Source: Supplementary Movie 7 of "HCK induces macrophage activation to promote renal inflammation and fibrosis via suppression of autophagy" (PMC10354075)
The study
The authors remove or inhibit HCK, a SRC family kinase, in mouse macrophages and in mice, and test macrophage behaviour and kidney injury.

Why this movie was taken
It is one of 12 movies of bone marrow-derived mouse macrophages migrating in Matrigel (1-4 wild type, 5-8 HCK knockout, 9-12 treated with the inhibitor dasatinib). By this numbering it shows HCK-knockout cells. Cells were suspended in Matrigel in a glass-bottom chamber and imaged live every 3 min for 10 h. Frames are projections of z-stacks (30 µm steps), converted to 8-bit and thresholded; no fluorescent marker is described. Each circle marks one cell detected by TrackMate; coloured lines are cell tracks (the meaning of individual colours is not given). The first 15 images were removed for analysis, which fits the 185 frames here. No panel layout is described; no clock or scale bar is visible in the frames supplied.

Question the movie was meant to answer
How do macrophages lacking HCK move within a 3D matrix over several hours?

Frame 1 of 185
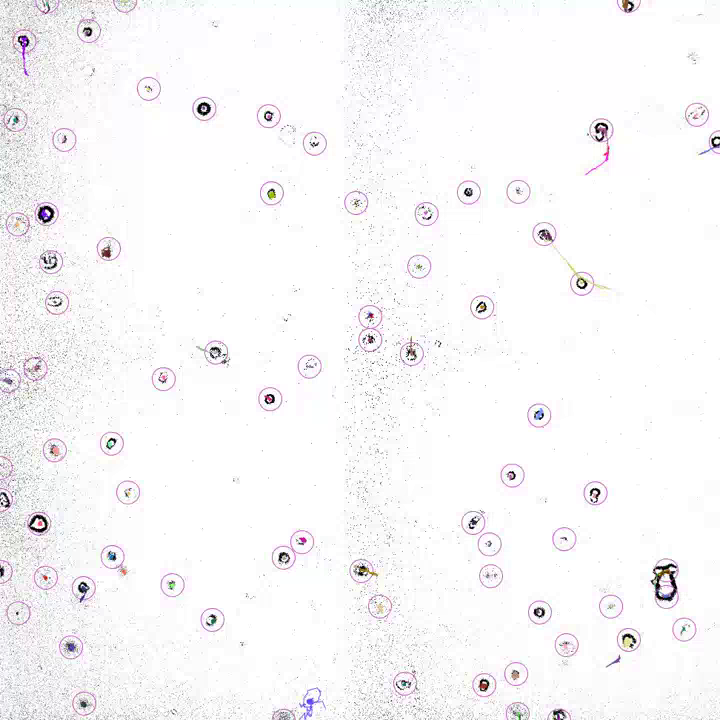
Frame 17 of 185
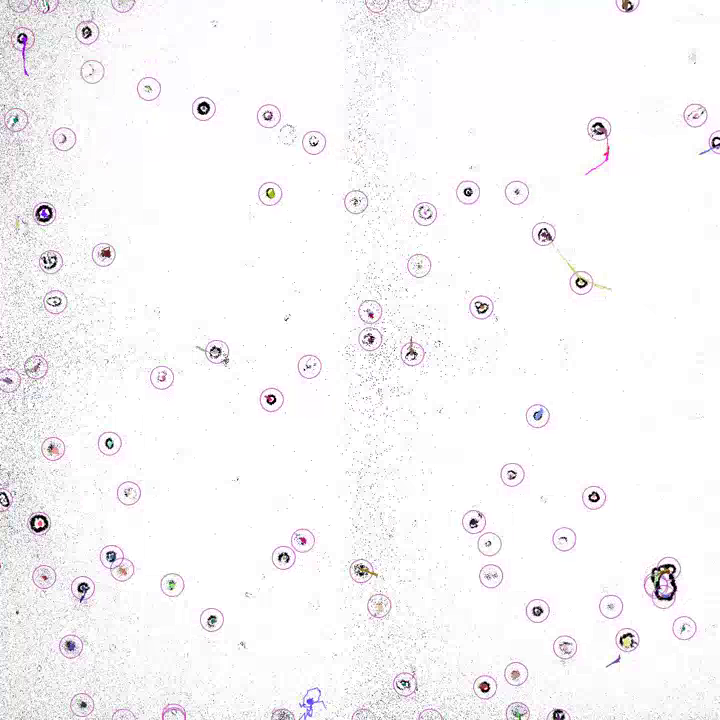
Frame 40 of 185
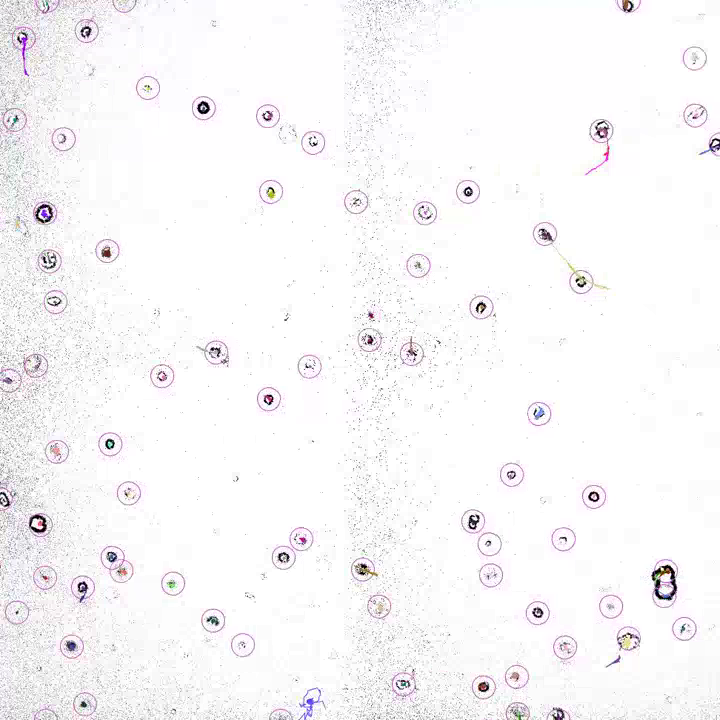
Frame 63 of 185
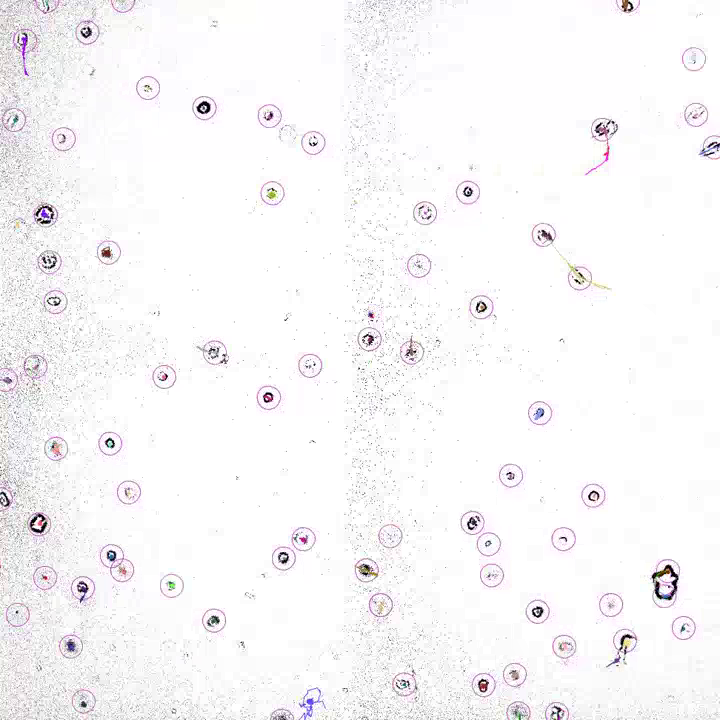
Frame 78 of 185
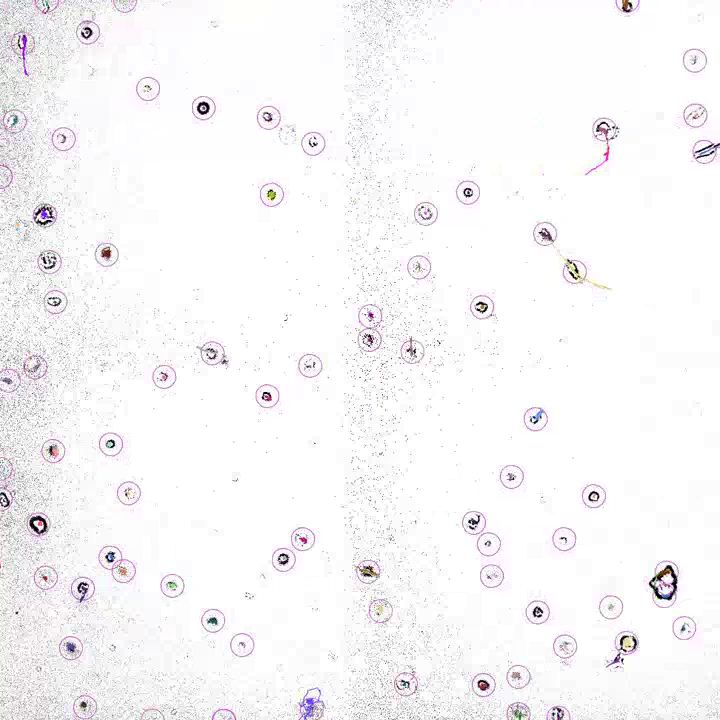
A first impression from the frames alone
A macrophage rocks back and forth along one short axis for about five hours, then settles at one end as a quiet ring. Frames show: the marked centre alternates between two ends of one axis, about a third of a detection-circle diameter apart (one end near frames 11, 64, 78-85 and 106; the other near 53-58, 69-74 and from 111). The outline changes between a compact and a tailed shape. From about frame 111 it stays a round ring at one end, with little visible movement. The notes do not describe this cell. Inference: protrusion and contraction may alternate between two poles without either gaining lasting grip, a small version of the leading cell's shuttling, and the rocking then stops. Caveat: the centre jumps between frames 63 and 64, so detection may be switching between two lobes of a nearly stationary cell. Sparse sheets may also alias the rhythm.

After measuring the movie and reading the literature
One macrophage rocks in place, then goes quiet
One HCK-knockout macrophage in a gel shifted its whole body back and forth, irregularly, over about one cell length for five and a half hours, then stopped at one end as a still ring; frequent reversals were also counted in a few normal and drug-treated cells, but this full sequence was found in only 1 of 371 tracked cells.

What this movie cannot show comes first. Nothing marks actin, adhesions, matrix or viability, and single z-slices are not available, so the cause is untested. The full sequence, frequent reversals followed by lasting quiet, was found in 1 of 371 tracked cells and in none of the five other movies.

For that one cell the observation holds. The first reader saw a small knockout macrophage rock along one axis and then stop, and worried that only the tracking circle was jumping. The pixels show that the cell itself shifts. Until about frame 110 its centre ranges over 10 px, nearly half a circle diameter; from frame 115 the range is 2.4 px. Its dark pixels follow the circle (r=0.985), the tips travel together (r=0.91) and body length changes little. Outside the drawn track, which hides part of the cell, the two ends are never both occupied (0 of 107 frames). Other cells do not jump at those times.

Three results go against the first reading. There is no period (p=0.41), and no two fixed ends: intermediate positions are common and the upper resting place creeps outward. There is no sign of dependence on the missing kinase: cells with at least eight reversals number 5 of 180 wild-type, 2 of 123 knockout and 1 of 68 dasatinib-treated (Fisher p=0.70). Four of the five wild-type cells are in one dense movie and several are messy, so a modest effect is not excluded. And settling is common: 7 of 42 mobile cells lose more than two-thirds of their motion. Rocking and stopping may thus be coincidence in a cell chosen afterwards.

The likeliest account is a macrophage shuffling in a small space without progress, then becoming quiet. Failed grip and confinement are inference. Sections 30 um apart leave room for focal-plane effects, especially in the single-frame flips. Quiet and dead cannot be separated.

The paper reports velocities only, shows no paths or reversals in Fig. 3F, and omits cells under 1 um/min as dead. At an inferred 1.74 um per px this cell covers 1.24 um/min early for a net shift of about 6 um, then 0.51 um/min. Step velocity can therefore count rocking as migration; whether this track entered Fig. 3F is unknown.

T cells in collagen also test routes without progress, and confined cells shuttle on microlanes. What is left as new is one macrophage in Matrigel, of low interest.

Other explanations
1. Detector switching between two lobes of a still cell: opposed by r=0.985 with dark pixels, tips moving together and 0 of 107 frames with both ends dark. About 0.05.
2. Focal or z-plane switching: 30-um z-steps exceed the cell size, so a small vertical shift could change which slice dominates, and slices may be laterally offset. For: single-frame flips at 64, 96 and 106, and the two-state preference. Against: multi-frame transitions (frames 50-54, 75-78), intermediates, creep of the upper position, unmoved neighbours. Not directly testable without slices. About 0.14.
3. Stage drift or codec artefact: common drift under 1 px, neighbours still. About 0.01.
4. A genuine two-pole oscillator caused by HCK loss: no periodicity, no KO excess (2/123 vs 5/180). About 0.05.
After frame 110, dead versus quiescent is unresolved: late speed 0.51 um/min, including jitter, is below the paper's 1 um/min dead-cell cut-off.

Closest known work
Nearest opened: PMC9090490: T cells in 3D collagen have run and stop modes; some test routes with multiple extensions and retractions, making little progress. Same: leukocyte shuffling in 3D with little net motion. Differs: T cell, seconds-scale, uropod often static, no lasting stop after hours.
Opened: PMC7153896: MDA-MB-231 cells shuttle quasi-periodically on short fibronectin lanes with stochastic repolarisation times. Same: back-and-forth on a confined axis. Differs: imposed 2D lanes, cancer cells, a measurable period.
Left as new: only that one Matrigel-embedded macrophage shifts its whole body aperiodically for hours and then stops.
Abstract only: PMC4848558, monocytes 'flutter rather than crawl'; PMC8115330, zebrafish macrophages cycle through shapes; PMC10881148, laminin makes macrophages faster but less persistent in 2D (Matrigel is laminin-rich: established knowledge).
Not opened: Cougoule 2010 (PMID 19897576), cited in the peer review file for HCK in BMDM 3D migration. From memory and untested: periodic 3D oscillation of zyxin-depleted cells; searches did not find it.

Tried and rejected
A first crop missed the cell and one script failed on a missing module. A broad ring detector lost most circles in the movies and was replaced; the replacement recovered the target in 182 of 185 frames. Periodicity: rejected. Lobe switching: rejected. Global drift: rejected. KO-specific rocking: not supported, not excluded. WT 1 cell 53 looked like a match by count but sits among debris with weaker body agreement (r=0.75). WT 3 cell 70 is a larger elongated cell whose shifts may include lobe switching. KO 5 cell 18 has 13 reversals but a median of only 2 dark px and nearly isotropic motion (0.79), so it may be noise.

